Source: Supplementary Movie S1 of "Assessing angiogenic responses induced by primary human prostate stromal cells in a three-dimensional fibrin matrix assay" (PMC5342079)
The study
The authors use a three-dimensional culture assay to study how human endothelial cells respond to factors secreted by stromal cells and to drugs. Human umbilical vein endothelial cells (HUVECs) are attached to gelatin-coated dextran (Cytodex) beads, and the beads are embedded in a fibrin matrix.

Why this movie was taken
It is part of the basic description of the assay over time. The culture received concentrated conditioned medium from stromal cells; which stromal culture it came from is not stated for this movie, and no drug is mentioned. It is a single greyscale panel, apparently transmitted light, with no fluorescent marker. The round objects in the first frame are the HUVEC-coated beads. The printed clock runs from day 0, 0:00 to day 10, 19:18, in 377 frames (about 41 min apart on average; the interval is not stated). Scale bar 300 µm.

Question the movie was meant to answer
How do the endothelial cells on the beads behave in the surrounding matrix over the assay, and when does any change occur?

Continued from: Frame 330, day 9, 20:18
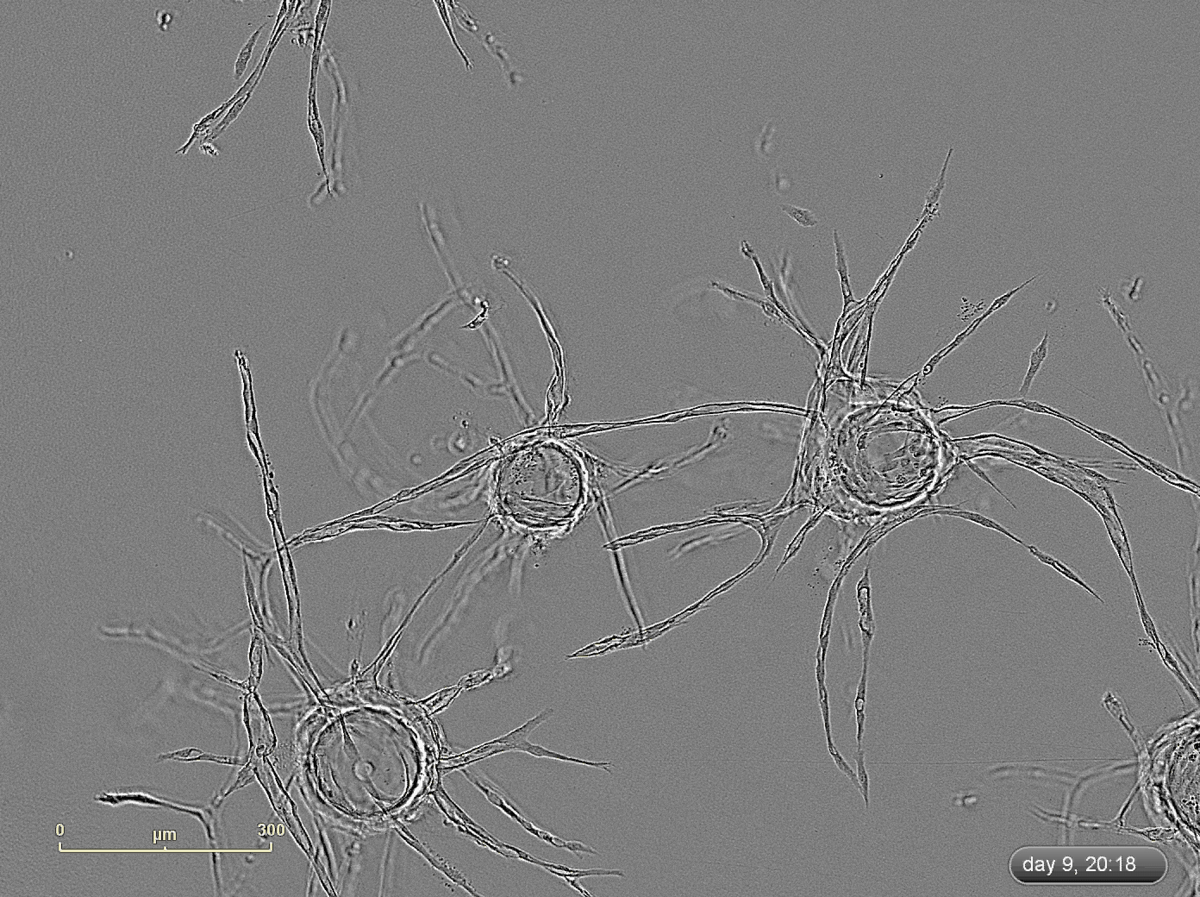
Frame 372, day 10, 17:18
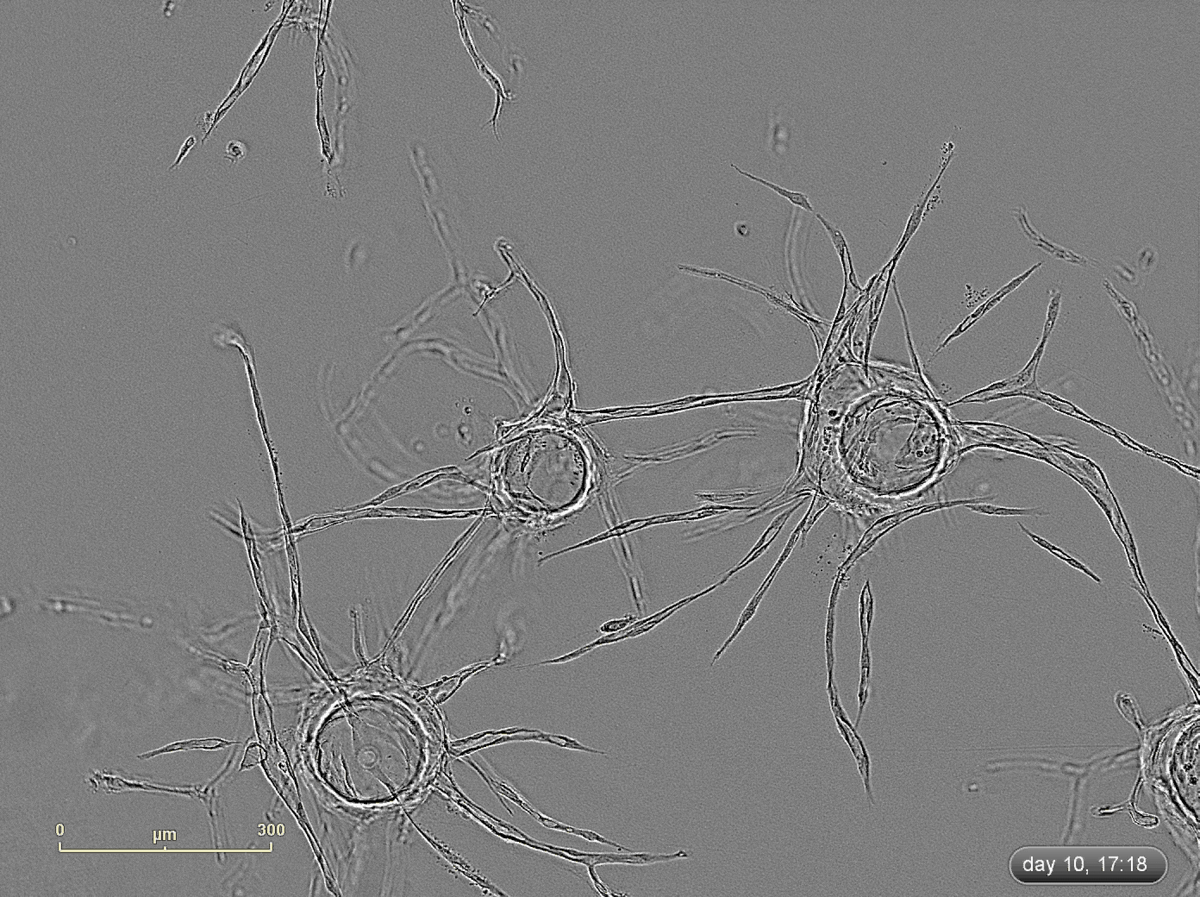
The endothelium is still extending at day 10, but the network stays dynamic rather than stabilising. Below the upper right bead, a short sprout lengthens by roughly 150 µm (about 7 µm per hour), and the lower leftward sprouts gain 60 to 90 µm, probably as leaders migrate and followers stretch or divide.

Leader–follower links break and re-form. This bead releases its upper right sprout by 23:48 and the end of its lower right sprout by day 10, 6:48. Conversely, one detached spindle becomes a branch of the arching sprout, and another lines up with an upward sprout, strengthening the case that detachment is reversible. On the largest bead, one sprout's outer cell rounds and separates by 3:18, then looks continuous again by 6:48.

The bridge to the smallest bead persists, but the strand running past that bead's top parts after 13:48, perhaps under traction. The largest bead's splayed tip loses one arm by then, so it did not found a lasting branch.

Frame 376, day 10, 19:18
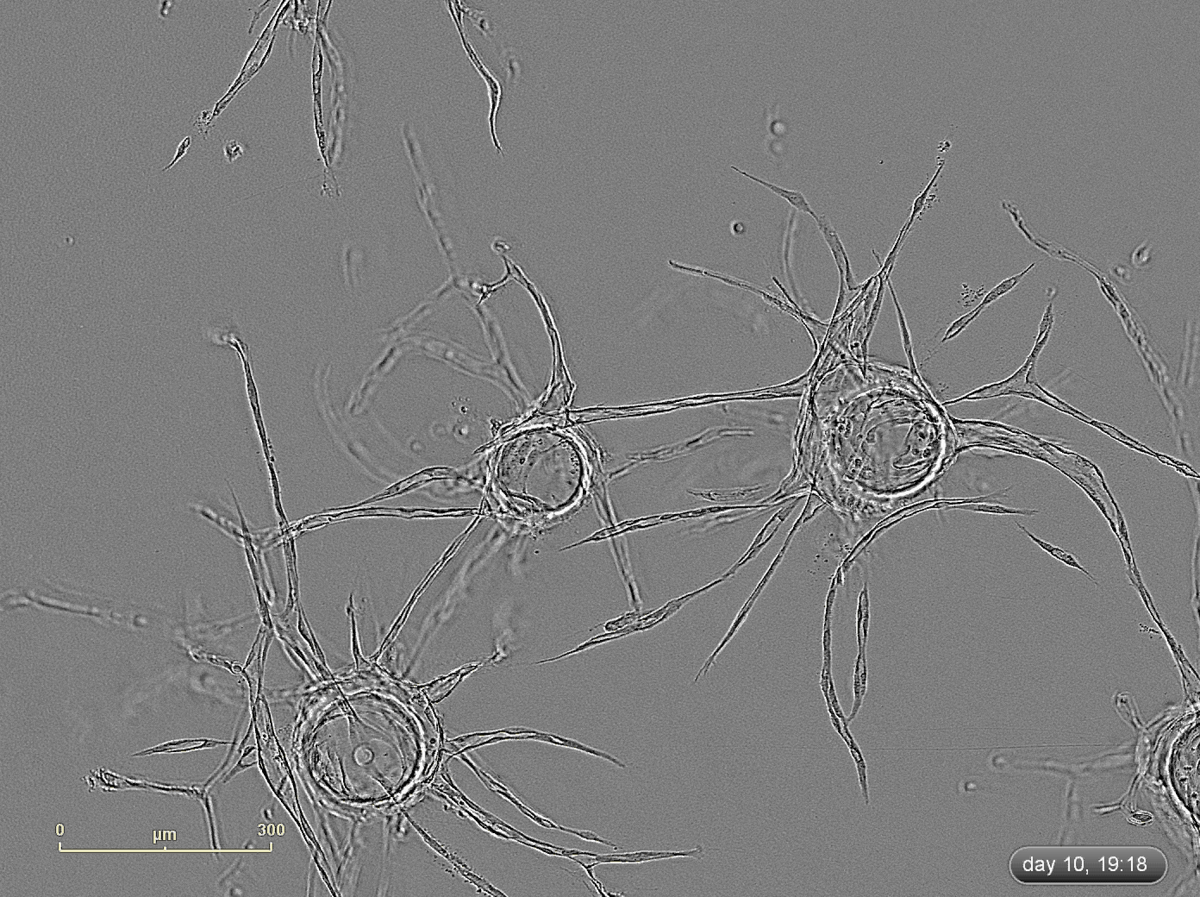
The endothelial cells are still advancing and withdrawing at separate tips as the movie ends, so there is no sign of a stable plexus. Allowing for a small shift of the whole field, one lower leftward sprout of the upper right bead gains about 30 µm, while its neighbour pulls back by roughly 35 µm. Opposite outcomes from one bead in the same medium suggest local control, probably by grip on the fibrin and support from followers. A right-hand sprout of the largest bead also gains about 35 µm. At these speeds, leaders are probably crawling or stretching, without needing division.

A new thin side spike on the upper right bead's upper leftward sprout suggests continued probing. Beyond this bead, a detached spindle now lines up with a formerly separate strand, possibly reconnecting, though the strand also came into better focus. The bridge to the smallest bead holds.

Overall, probing began within hours, sustained invasion around days 3 to 4, and bead-to-bead contacts late on day 6; lumens and true anastomoses remain unproven.

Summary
HUVECs on each bead act like a parent-vessel endothelium facing provisional matrix. In related assays, soluble factors select invasive tip cells, which open fibrin with proteases while followers supply the stalk. Here, cells sent short spikes into the fibrin from about 3 h and branched processes by 5 h, probably by actin-driven probing. Most processes stayed short or came and went through day 1. By day 2, 20:00 a few had gained swollen ends, probably cell bodies moving out. Between days 3 and 5 probing became sustained invasion. Outgrowth was brisk from day 5 to day 8, often at 5 to 10 µm per hour, and sprouts reached 200 to 350 µm, probably through leader migration with followers moving in, stretching or dividing. From late on day 6 sprouts from different beads met, and some bridges lasted to the end. Leading cells were lost from day 3 onward, often with recoil of the sprout behind them, and some were regained, so the network was still remodelling at day 10, 19:18.

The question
The movie answers both parts clearly for morphology and timing, but only partly for vessel formation. The endothelial cells leave their beads as branching sprouts, in stages: confined at day 0, 0:00; probing by 3 to 5 h; a few committed processes at day 2, 20:00; sustained invasion by day 4, 19:00; lasting bead-to-bead contact from day 6, 21:18; and remodelling at day 9, 12:48 and day 10, 19:18. Onset differs among beads, and only four are followed, with sprouts from another entering the field from day 6. Lumens and true anastomoses are not established without markers or depth. One detached cell rounds up and doubles around day 8, 0:18, so division is likely there, but its share in sprout growth is unknown. With no control shown, the movie cannot attribute sprouting to the conditioned medium.

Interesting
First, leading cells detach as spindles, and some rejoin: the upper right bead's long leftward sprout lost its leader on day 6, met it again, lost it on day 7 and regained it. Sprouts often recoil at the break, so junctions probably yield to traction yet can re-form. Detachment is certain, realignment well supported, junction re-formation a guess. VE-cadherin and nuclear reporters with confocal time-lapse would test this.

Second, the strand linking the upper right and partly visible beads becomes a broad, double-edged trunk near the upper right bead by day 10, while most free sprouts stay thin. It could be a lumen, several cells abreast or overlapping strands. The widening is fairly certain, a lumen only possible. Podocalyxin staining with optical sections, or dye injection, could distinguish these.

Third, the upper right bead kept one main sprout in focus until day 3, 12:00, then recruited many as that sprout's leader turned granular and broke up. Slow protease induction, division on the bead or fading Notch-based restraint, perhaps with loss of the leader, could explain the lag. The delay is clear there, its cause a guess. EdU labelling, MT1-MMP inhibition and timed Notch inhibition across many beads would separate these.

